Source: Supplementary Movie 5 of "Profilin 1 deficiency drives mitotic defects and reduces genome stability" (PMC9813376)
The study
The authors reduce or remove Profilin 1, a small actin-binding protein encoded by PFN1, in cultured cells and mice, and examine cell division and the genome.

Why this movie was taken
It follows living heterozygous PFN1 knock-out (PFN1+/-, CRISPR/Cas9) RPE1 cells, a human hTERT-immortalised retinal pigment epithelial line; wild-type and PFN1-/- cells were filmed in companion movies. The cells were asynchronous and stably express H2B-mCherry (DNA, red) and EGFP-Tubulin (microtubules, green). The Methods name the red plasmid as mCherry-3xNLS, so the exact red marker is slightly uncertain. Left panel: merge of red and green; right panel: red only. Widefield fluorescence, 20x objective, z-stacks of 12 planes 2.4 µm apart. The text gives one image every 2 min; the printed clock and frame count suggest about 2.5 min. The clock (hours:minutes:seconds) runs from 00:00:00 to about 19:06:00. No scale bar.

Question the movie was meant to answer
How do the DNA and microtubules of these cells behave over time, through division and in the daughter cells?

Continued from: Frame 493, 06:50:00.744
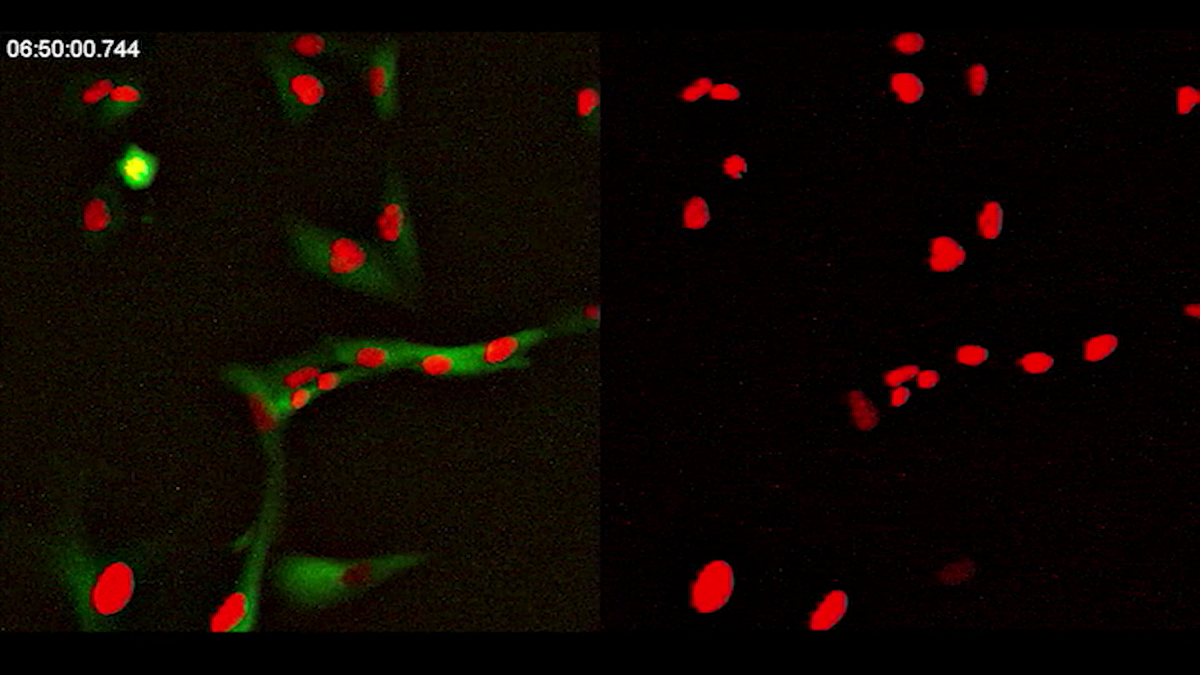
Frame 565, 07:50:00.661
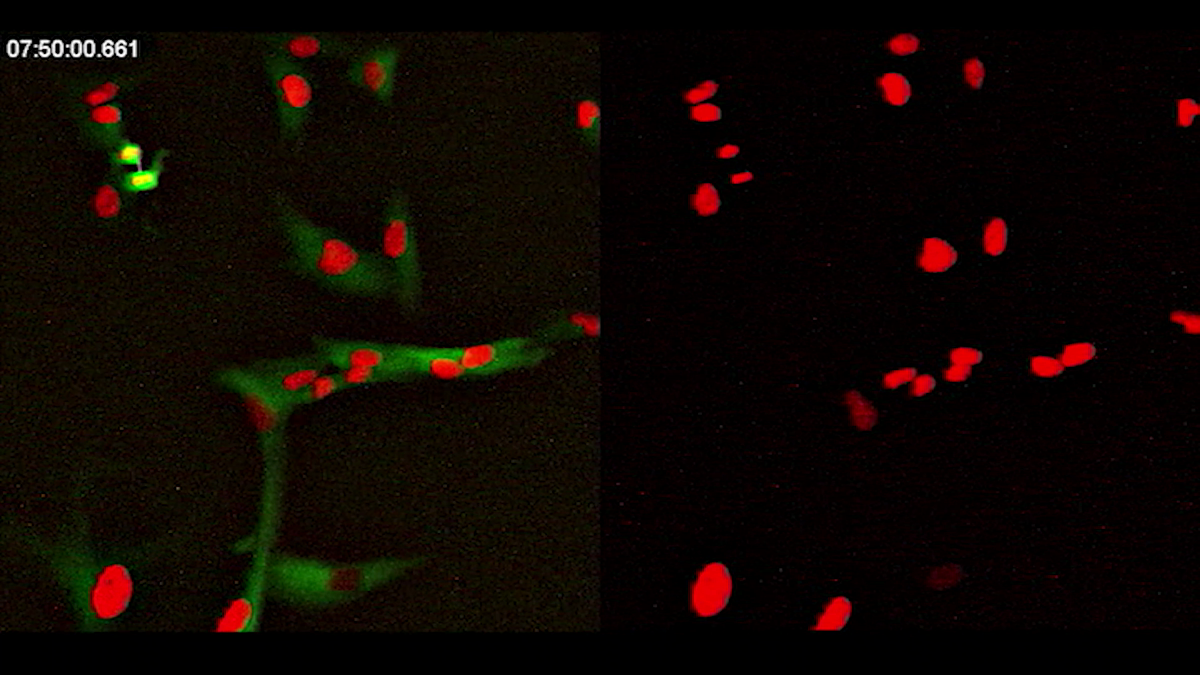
The triangular cell that had rounded up struggles briefly to align one or a few chromosomes, then segregates and furrows. A nub of DNA projects from its jagged mass at the start and lies as a separate speck beside the forming plate at about 07:05 to 07:07. It joins a narrow metaphase plate by 07:10, as late-congressing chromosomes do once the spindle captures them. The plate holds until about 07:30, and two masses are separate by 07:35, so anaphase follows condensation by about 50 to 55 minutes, somewhat slower than the first division.

By 07:50 the daughters are distinct tubulin-rich bodies joined by a thin straight strand. No matching strand appears in the DNA panel, so this is probably the microtubule bundle of the midbody and not a chromatin bridge. The contractile ring can evidently close the cell to a narrow bridge with reduced Profilin, but abscission is not shown. No lagging chromosome is resolved in anaphase, and one daughter is already extending protrusions.

The first division's daughter nuclei stay separate as they advance past the rod-shaped nucleus, and the forward one meets the next nucleus in the chain. The front two chain nuclei also converge until they touch, probably crowding again. The upper-left nuclear pair rotates from side by side to stacked. The giant nucleus remains in interphase.

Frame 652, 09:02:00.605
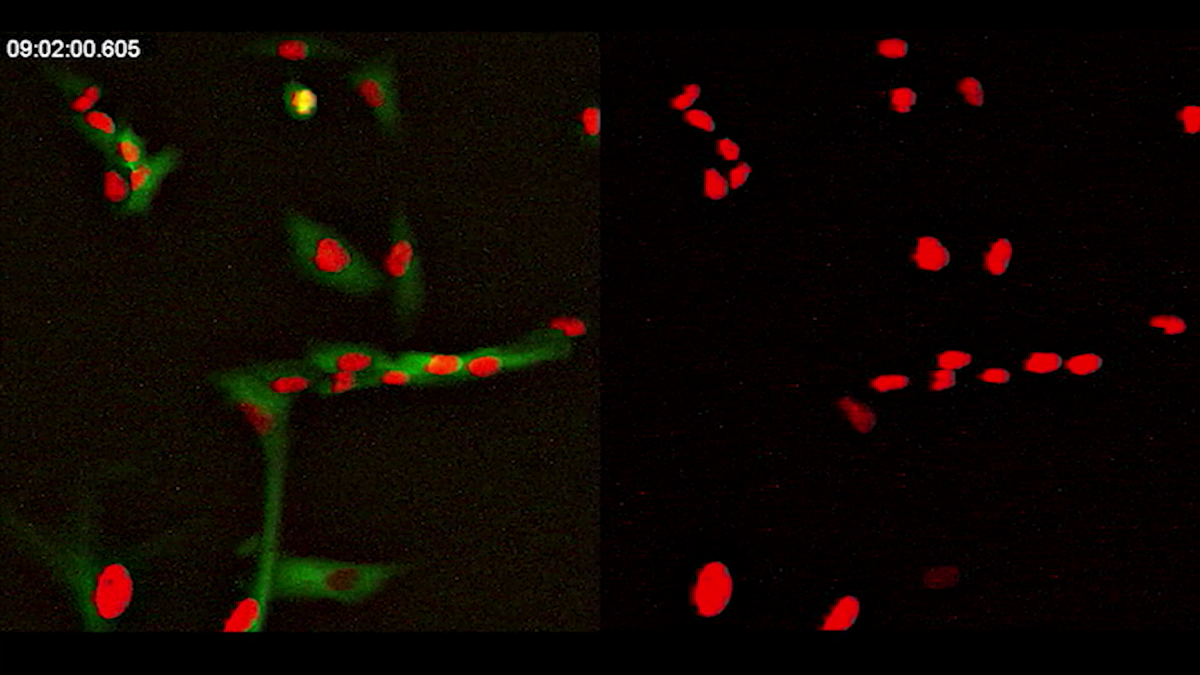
A third cell enters mitosis. The spread cell near the upper edge keeps a smooth nucleus until about 08:28, tubulin gathers over it by 08:38, and by 08:50 it has rounded with small, jagged DNA. At 09:02 its chromosomes are still clumped amid dense tubulin, probably a prometaphase spindle, with no metaphase plate resolved. Rounding within roughly 20 minutes again argues that the cortex can contract with reduced Profilin.

The second division's daughters are leaving mitosis: their nuclei enlarge, and their tubulin dims and spreads as they flatten. The midbody strand shortens as they draw together, leaving a small bright tubulin focus between them until about 09:00, probably the midbody itself, so neither abscission nor regression can be claimed. One daughter's nucleus has a dim, tubulin-filled centre from about 08:30 to 08:55, as if its chromatin had reassembled as a ring. Two nuclei remain, with no resolved micronucleus.

In the chain, the front two nuclei merge in outline, then reappear with their order apparently swapped, so they slid past each other without fusing. The first division's forward daughter passes its neighbour and moves away from its sister, with no visible chromatin strand, while the sister nucleus becomes irregular, perhaps squeezed by crowding. The giant nucleus remains in interphase.

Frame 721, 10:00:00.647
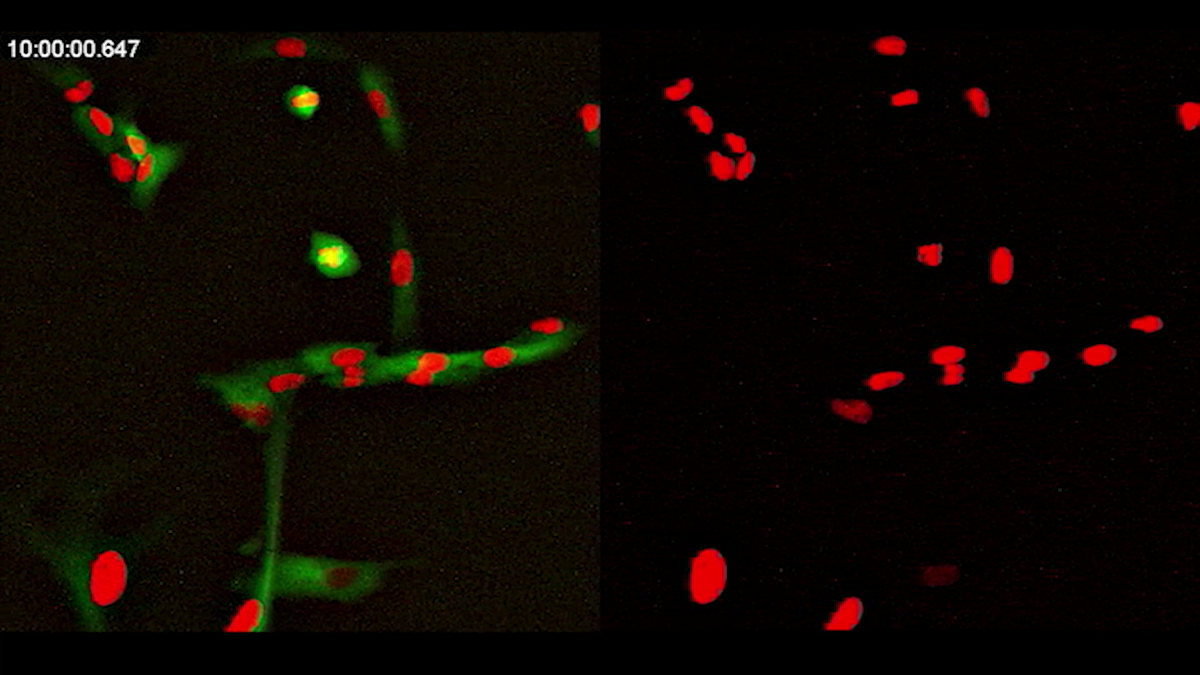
A fourth cell enters mitosis while the third struggles to align all its chromosomes. In the third, by about 09:08 a small DNA fragment lies apart from the main mass. It shifts toward and away from the mass, is still distinct at 09:35, and is drawn in by about 09:40. This is probably one or a few late-congressing chromosomes that the spindle captured with difficulty. The mass turns ragged again from 09:45 to 09:52, then forms a short bar flanked by tubulin at 10:00, probably a metaphase plate. At 70 minutes after condensation without anaphase, this cell is slower than the first two, consistent with a checkpoint delay but not proof of a Profilin effect.

The fourth cell, the one with the formerly lobed nucleus, condenses between 09:12 and 09:22 as it retracts. Its DNA remains spiky and unaligned, and its outline angular, at 10:00, so rounding looks incomplete.

In the chain, the first division's forward daughter touches the nucleus ahead, while its sister becomes clearly notched: a misshapen nucleus or overlapping bodies. The giant nucleus remains in interphase.

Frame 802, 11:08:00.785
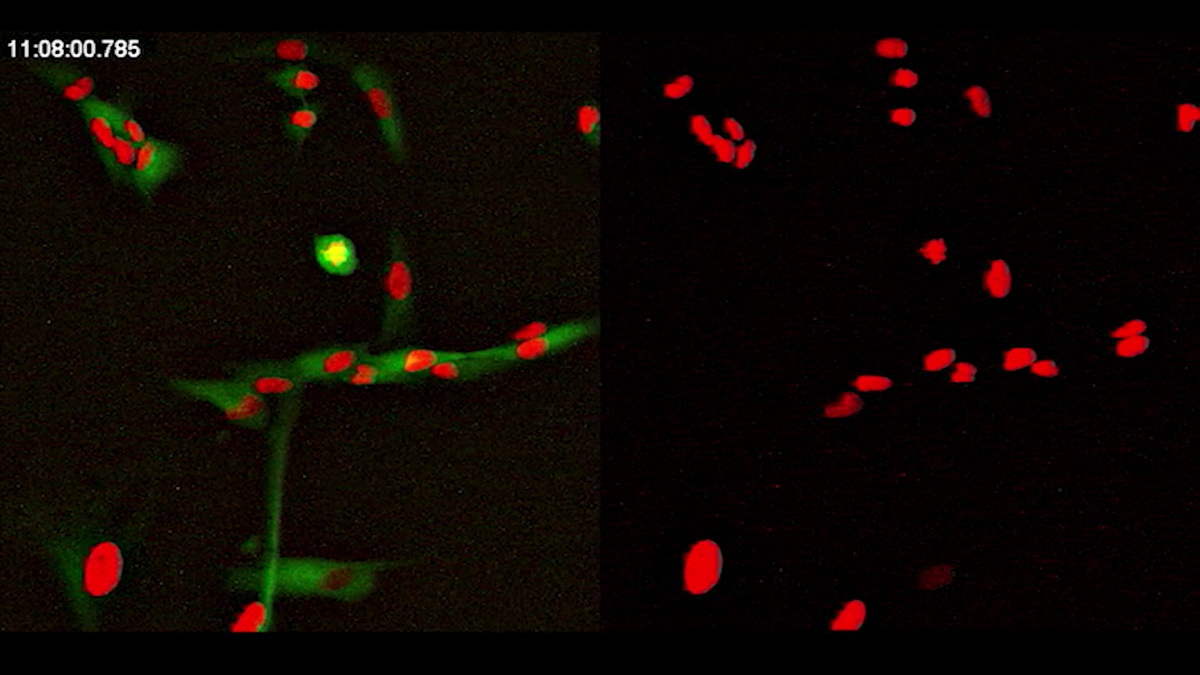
The third cell now resolves its alignment delay and divides. Its plate opens at about 10:02 into two chromatin masses that are separate by 10:05, about 75 minutes after condensation, consistent with the checkpoint waiting for the late chromosome. By 10:17 a thin tubulin strand joins the daughters with no DNA counterpart, so it is probably the midbody. The nuclei then enlarge as tubulin dims; no lagging chromatin or micronucleus is resolved, though a single missegregated chromosome could escape detection.

The fourth cell has rounded up more fully but remains stalled. About 105 minutes after condensing, its DNA is still spiky and never forms a stable plate, while dense tubulin sits centrally in a star-like mass. This suggests prolonged prometaphase with an active checkpoint, perhaps from a monopolar or multipolar spindle, though the poles are unresolved.

In the chain, the first division's forward daughter slides past its neighbour. Its notched sister moves as one unit and stays notched, favouring a misshapen nucleus over overlapping bodies. The giant nucleus remains in interphase.

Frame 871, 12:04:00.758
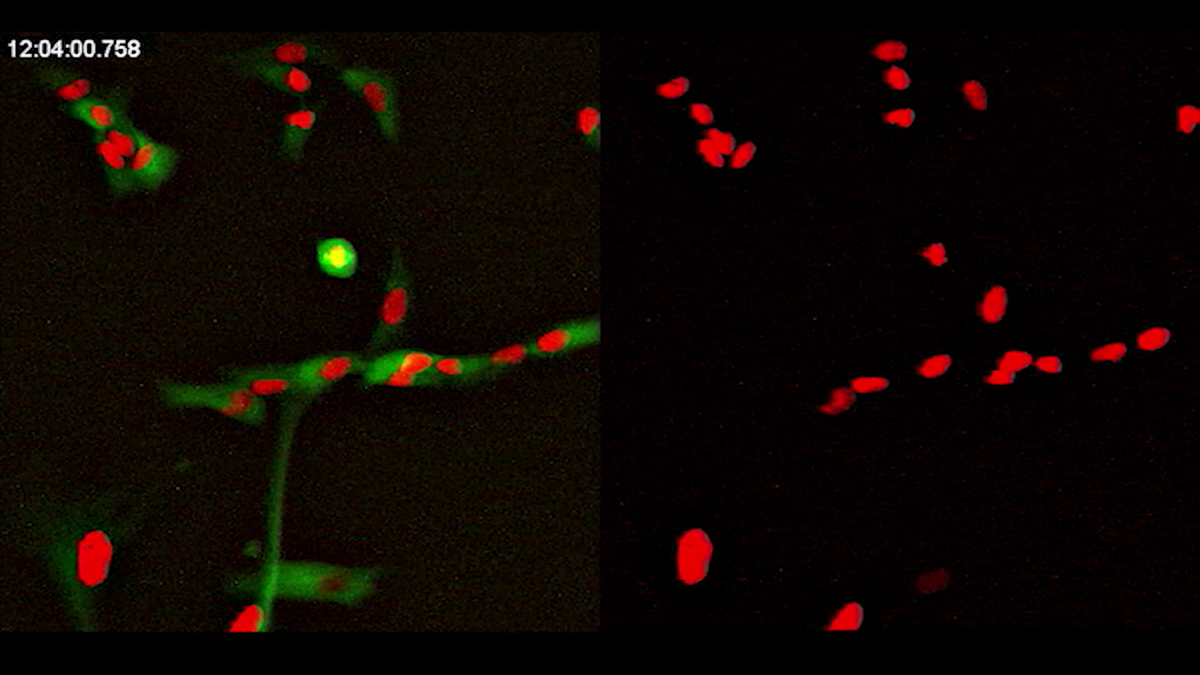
The fourth cell is still held in mitosis, now about 165 minutes after its chromosomes condensed and roughly twice as long as the third cell took to reach anaphase. It is rounder, so the cortex sustains tension, but its DNA remains a small spiky clump within dense central tubulin. The projections change without settling into a lasting plate, probably because chromosomes keep making and losing unstable attachments that sustain the checkpoint. A spindle-pole defect could explain this, though one cell cannot link it to Profilin.

In the chain, the front two nuclei slide from side by side to end to end, the trailing one stretching before a clear gap opens by 11:54 with no visible strand. This supports separate nuclei squeezing past each other. The first division's notched daughter becomes flatter and less notched, then overlaps the nucleus ahead, so its shape is at least partly deformable. Behind it, the tubulin thins as neighbouring cells draw apart.

The third division's daughters remain separate, but their tubulin link fades; abscission cannot be confirmed. The giant nucleus remains in interphase.

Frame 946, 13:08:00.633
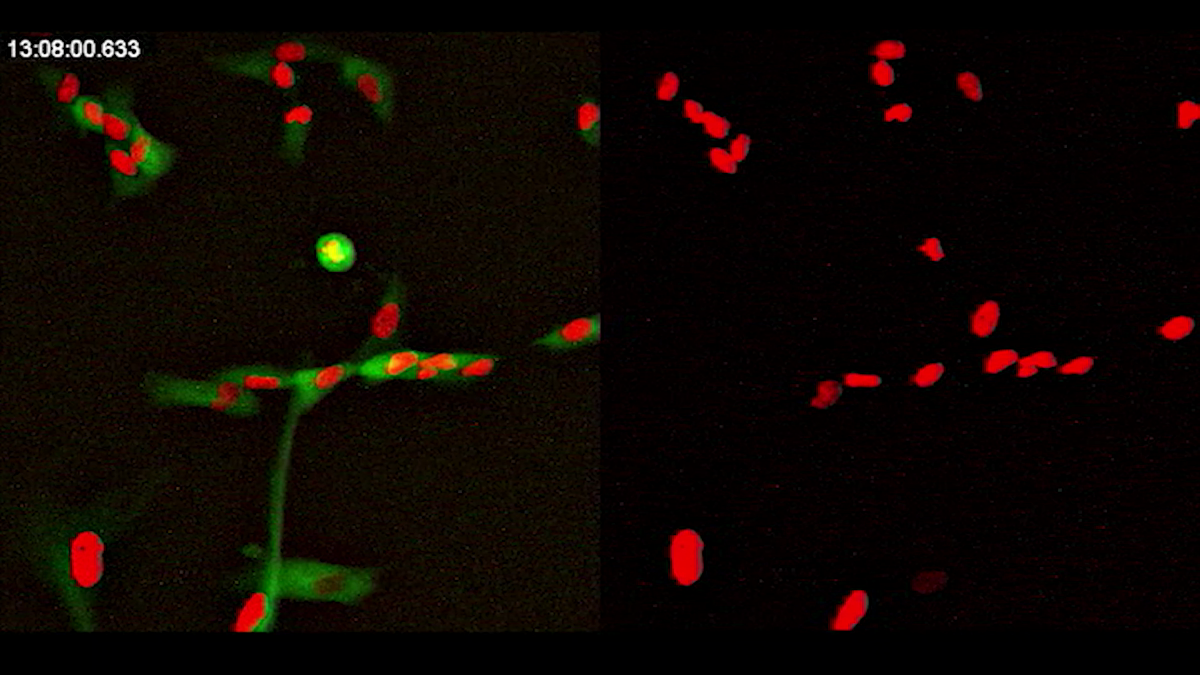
The fourth cell remains trapped in mitosis, now nearly four hours after its chromosomes condensed. Its cortex still holds it round, but its DNA stays a small clump with a shifting side projection beside dense central tubulin, and neither a lasting plate nor anaphase appears. The checkpoint is probably still blocking cyclin B destruction. In other RPE1 work, far shorter delays can arrest daughters through p53, so this cell may cease proliferating even if it divides.

The leading chain cell breaks away. Its tubulin link thins early and then opens into a gap as its nucleus advances and the next recoils, with separation slowing after the first 20 to 30 minutes. This suggests adhesion under tension giving way, with no visible chromatin strand. Behind them, a small nucleus, probably the first division's notched daughter, slides under its neighbour and emerges ahead.

The crowded upper-left nuclei spread into distinct bodies, which argues against fusion. The giant nucleus develops a slight waist without condensing, probably deformation rather than division.

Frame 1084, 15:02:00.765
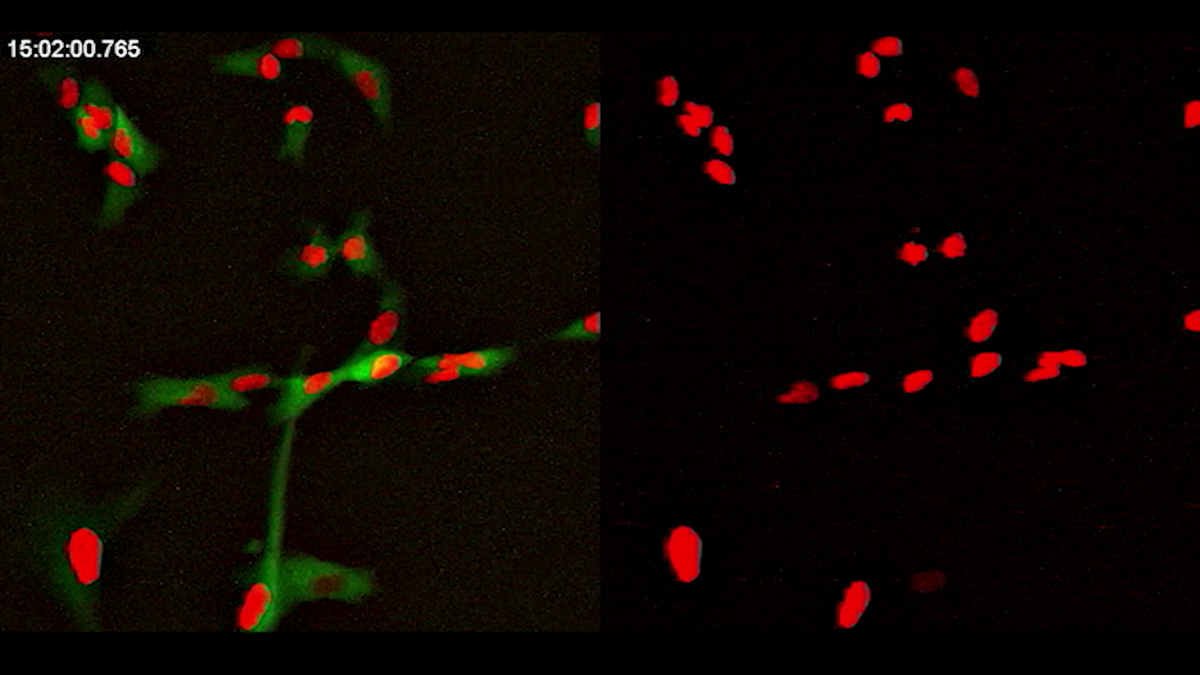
The fourth cell finally leaves mitosis, about 4.2 hours after condensing, and its chromosomes do not separate cleanly. Its DNA is still one clump at 13:28, starts to part at about 13:35, and by 13:44 has become two main masses and a small separate fragment among irregular tubulin-rich bodies. A thin H2B-mCherry strand spans the gap between the two masses as they part and is still there at 15:02. This is a chromatin bridge: the third division's daughters, separated as widely, showed no H2B between them. Sister chromatids held together by entanglement, fusion or faulty attachments could make it. The checkpoint may have been satisfied or have slipped; without a resolved plate, neither a multipolar spindle nor severe misattachment is excluded.

The daughters flatten as their chromatin expands, but their nuclei stay lobed, as if the envelope had enclosed poorly gathered chromosomes. The fragment persists in its own tubulin-filled process, so it is probably a micronucleus, or DNA in a cell fragment. The two bodies show furrowing, but trapped chromatin makes abscission doubtful.

In the chain, the front nucleus falls back as the two behind slide past, and their group begins to part from the cell behind as the tubulin between them thins. The giant nucleus loses its waist without condensing.

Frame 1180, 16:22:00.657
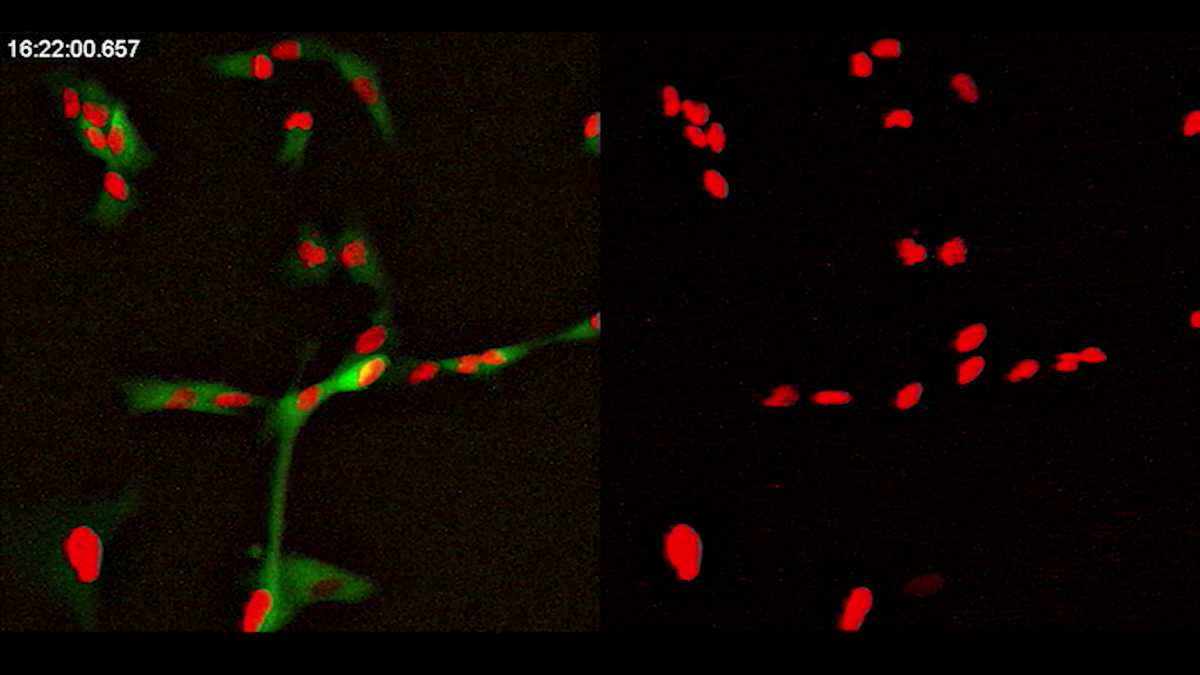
The faulty division has given two daughters that persist in interphase with misshapen nuclei still tied together by chromatin. More than two and a half hours after their chromatin began to part, a thin H2B-mCherry strand still crosses the gap between them, fainter than the nuclei but above the surrounding background throughout, so the chromatin bridge has outlived mitosis. In other RPE1 work such bridges also last into interphase, with a median life of about 10 hours (PMC7347108). Both nuclei remain knobbly while their tubulin dims and spreads. This lobing now looks like a lasting defect, not a brief stage of nuclear reassembly, probably because the envelope formed around scattered chromosomes and the bridge pulls on it. The small DNA body comes closer to the same daughter, which strengthens the micronucleus reading. Arrest or DNA damage cannot be judged from these markers.

At the chain's front, one of three crowded nuclei drops behind and a gap opens by about 15:42, while the two ahead advance still touching. Their cell's tip rejoins the leading cell through a tubulin-filled link by about 15:54, so the earlier break was reversible. In the upper-left group, the irregular clump separates into two nuclei, revealing overlap. No cell enters mitosis, and the giant nucleus remains intact.

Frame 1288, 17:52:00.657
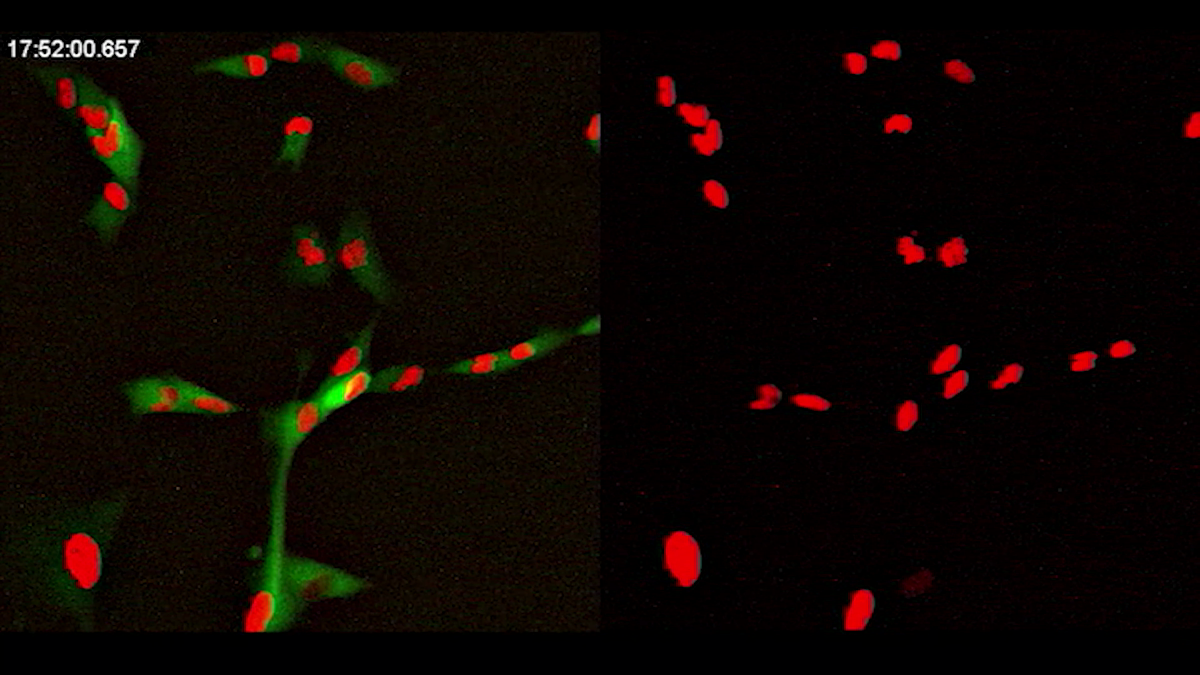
The faulty division's daughters remain in interphase with knobbly nuclei four hours after their chromatin parted, so the lobing is durable and neither cell has re-entered mitosis. The chromatin bridge between them persists as a very thin, beaded H2B-mCherry strand, clearest from about 16:52 to 17:22; its weakest stretches come close to the detection limit, so a fine break cannot be excluded. In other RPE1 work, such bridges snap when actomyosin and cell movement stretch them (PMC7347108). These daughters hardly move apart, so the strand is barely being extended. The small DNA body stays close beside the same daughter, consistent with a micronucleus.

The neighbouring interphase cells mostly retract and release contacts. One daughter's process loses its link to the chain cell below, whose nucleus draws back. Near the upper edge, a cell holds its long tail until about 17:08, then withdraws it by 17:22, as if an adhesion gave way under actomyosin tension.

The chain's front nuclei separate with no visible strand, supporting crowding, while two upper-left nuclei overlap again. The giant nucleus remains intact.

